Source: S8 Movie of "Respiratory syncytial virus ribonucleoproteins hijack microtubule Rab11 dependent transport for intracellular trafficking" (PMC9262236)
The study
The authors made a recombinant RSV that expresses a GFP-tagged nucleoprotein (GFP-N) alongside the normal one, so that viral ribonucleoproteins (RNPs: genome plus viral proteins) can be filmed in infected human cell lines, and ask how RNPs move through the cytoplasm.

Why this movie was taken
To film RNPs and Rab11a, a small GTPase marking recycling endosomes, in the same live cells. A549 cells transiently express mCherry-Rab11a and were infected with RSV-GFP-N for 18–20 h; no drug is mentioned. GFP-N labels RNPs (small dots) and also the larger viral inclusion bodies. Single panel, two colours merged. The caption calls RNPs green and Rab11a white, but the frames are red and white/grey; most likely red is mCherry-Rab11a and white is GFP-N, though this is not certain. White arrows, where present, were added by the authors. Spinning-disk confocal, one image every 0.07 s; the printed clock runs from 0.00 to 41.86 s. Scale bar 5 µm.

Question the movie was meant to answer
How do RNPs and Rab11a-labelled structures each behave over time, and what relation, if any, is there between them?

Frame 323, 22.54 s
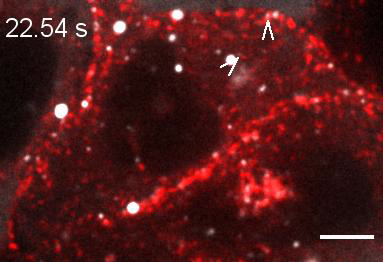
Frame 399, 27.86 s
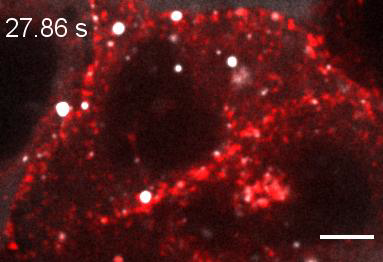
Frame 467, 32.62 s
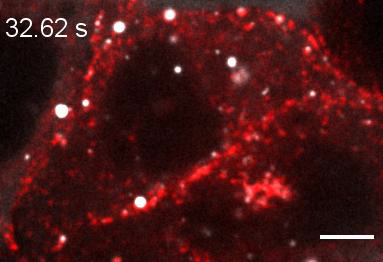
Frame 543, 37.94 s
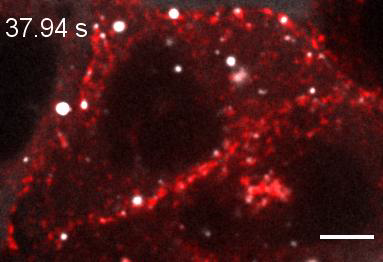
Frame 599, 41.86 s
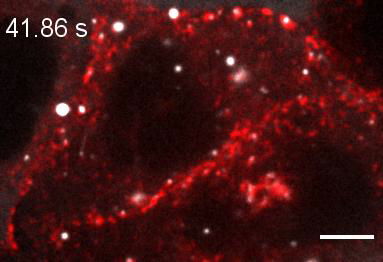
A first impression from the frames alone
A GFP-N filament about 2 µm long moves as one unit inside or along the cell. Seen: a thin GFP-N line with a brighter rear end travels about 1.6 µm in the last second, keeps its length and has no clear Rab11a. Motion blur is unlikely, because round dots moving faster elsewhere do not make a line this long. Inference: it may be a pre-assembled viral filament, RNPs in a row, or RNP in a tubule without tagged Rab11a. A filament moving without Rab11a would be a second form of cargo.

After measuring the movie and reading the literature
Viral filaments travel lengthwise, one round a loop
In one cell infected with respiratory syncytial virus, two thin threads carrying the viral nucleoprotein, about 1.5–2 micrometres long, travelled end-first at 2–4 micrometres per second, one of them round a full small loop, with no Rab11a marker detected along them.

Tests that would settle the meaning could not be run: there is no F or G label, no depth information and no labelled track in this movie, and the drug and siRNA movies were too insensitive to a rare event. What follows separates what is seen from what is not tested.

Seen: the reported thread is real. In the last second a GFP-N line of about 2 µm with a bright rear end advances about 1.5 µm. Both ends move equally and its length holds within fitting error, while it comes into focus. Inclusion bodies stay still, and a 70 ms exposure cannot smear a dot into such a line. The run is shorter than the thread.

A second thread, over the nucleus in frames 270–313, is the stronger case. It enters from the left, bends round a loop of 1–2 µm, rejoins its path and leaves to the upper right: 7.7 µm in 2.7 s. Its travel stays within a median of 7 degrees of its long axis while that axis turns a full circle; shifted controls give at least 28 degrees. Against this, single-frame length varies from 0.95 to 2.17 µm, raw steps are noisy, and segmentation loss biases toward alignment. The ring in the projection does not depend on that test.

So 2 of 2 measured threads, in one field, moved end-first, and 1 of 2 looped. A third moving object shortened from up to 1.9 to below 1 µm, so constant length is not general.

Rab11a was not significantly above background on 2 of 2 threads, but the first was on the positive side (84th percentile), with red at its bright end in some frames. 'Without Rab11a' is therefore not shown.

Other movies: 1 probable case of 5 opened, by eye, in the non-targeting siRNA control; no clear case under nocodazole or Rab11a siRNA, a weak negative.

The source paper shows GFP-N in F-positive filaments in fixed cells (Fig 1) and round RNP dots moving with Rab11a (Fig 6); I found no moving filament in the text read. The nearest paper opened, PMC5610308, already reports RSV filaments inside cells extending and retracting at 2 µm/s or more, microtubule- and dynein-dependent. A 2007 paper on the dynamics of filamentous viral RNPs is cited there and could not be opened. What is left as new is whole-filament, end-first travel, once round a loop, with Rab11a imaged alongside. Transport on an internal track is the best reading, at about 55%; movement on the outer cell surface is the main rival.

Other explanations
1. Viral filament on the outer cell surface, drawn along by cortical actin or attached receptors: about 22%. FOR: the paper's F-positive filaments are mostly at the edge, and PMC5610308 cites earlier work on actin-dependent filament motion. AGAINST: 3–4 µm/s is fast for actin-driven surface movement (established knowledge); edge rods here mostly wobble in place. Not tested.
2. Free extracellular filament diffusing or carried by flow: about 8%. FOR: both filaments appear through the focal plane; raw step cosine only 0.52. AGAINST: the looped trail, with body along path; changing directions exclude a uniform flow.
3. Row of separate RNPs, or RNPs in a Rab11a tubule with too little tag: about 13%. FOR: filament 1 has a bright rear end with red contrast up to 16 in some frames; a Rab11a tubule with a GFP-N dot sits near x=137, y=150 for most of the movie; the third object shortens. AGAINST: shaft red not above shifted copies. Closely spaced dots could not be resolved.
4. Artefact (motion blur, drift, compression, bleed-through): about 2%. Blur 0.28 µm at most, static bodies do not move, and bleed-through would need a red line brighter than the white one.

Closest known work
NEAREST OPENED: PMC5610308 (Vanover 2017). Same: RSV filaments reported inside live cells, speed of at least 2 µm/s, microtubule- and dynein-dependent, genomic RNA loaded before the plasma membrane; nocodazole halted all filaments and RNAs; the model uses the recycling endosome. Differs: it measured extension and retraction from vesicles, N was mostly in vesicles, and I found no live Rab11a imaging. LEFT AS NEW: whole GFP-N filaments displaced end-first at near-constant length, one round a loop, with Rab11a imaged in the same cell.
Santangelo & Bao 2007 (NAR, 'Dynamics of filamentous viral RNPs prior to egress'): seen only as a citation; searches did not return it; not opened. By title it may already contain this.
PMC9262236 (source; opened): Rab11a/microtubule transport of RNP dots.
PMC3396619 (abstract opening only): RSV filaments assemble at the surface independently of host cytoskeleton.
PMC10653870 (abstract opening only): budding filaments of the related metapneumovirus contain genome.

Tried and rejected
Drift: inclusion bodies move 0.3 px or less. Motion blur: too short by several-fold. Bleed-through from a red tubule: red contrast not above shifted placement. A dot sliding on a static line: both ends move equally. Third object (frames 308–326), elongated then compact: not counted, and it weakens any claim that all such objects keep their length. Ridge detection without temporal subtraction gave mainly clock, edge and Golgi hits. The first scan of other movies gave no output; its replacement mainly found inclusion-body edges and was repeated with those masked. Not tested: position inside the cell, filament identity, track, Rab11a or microtubule dependence.

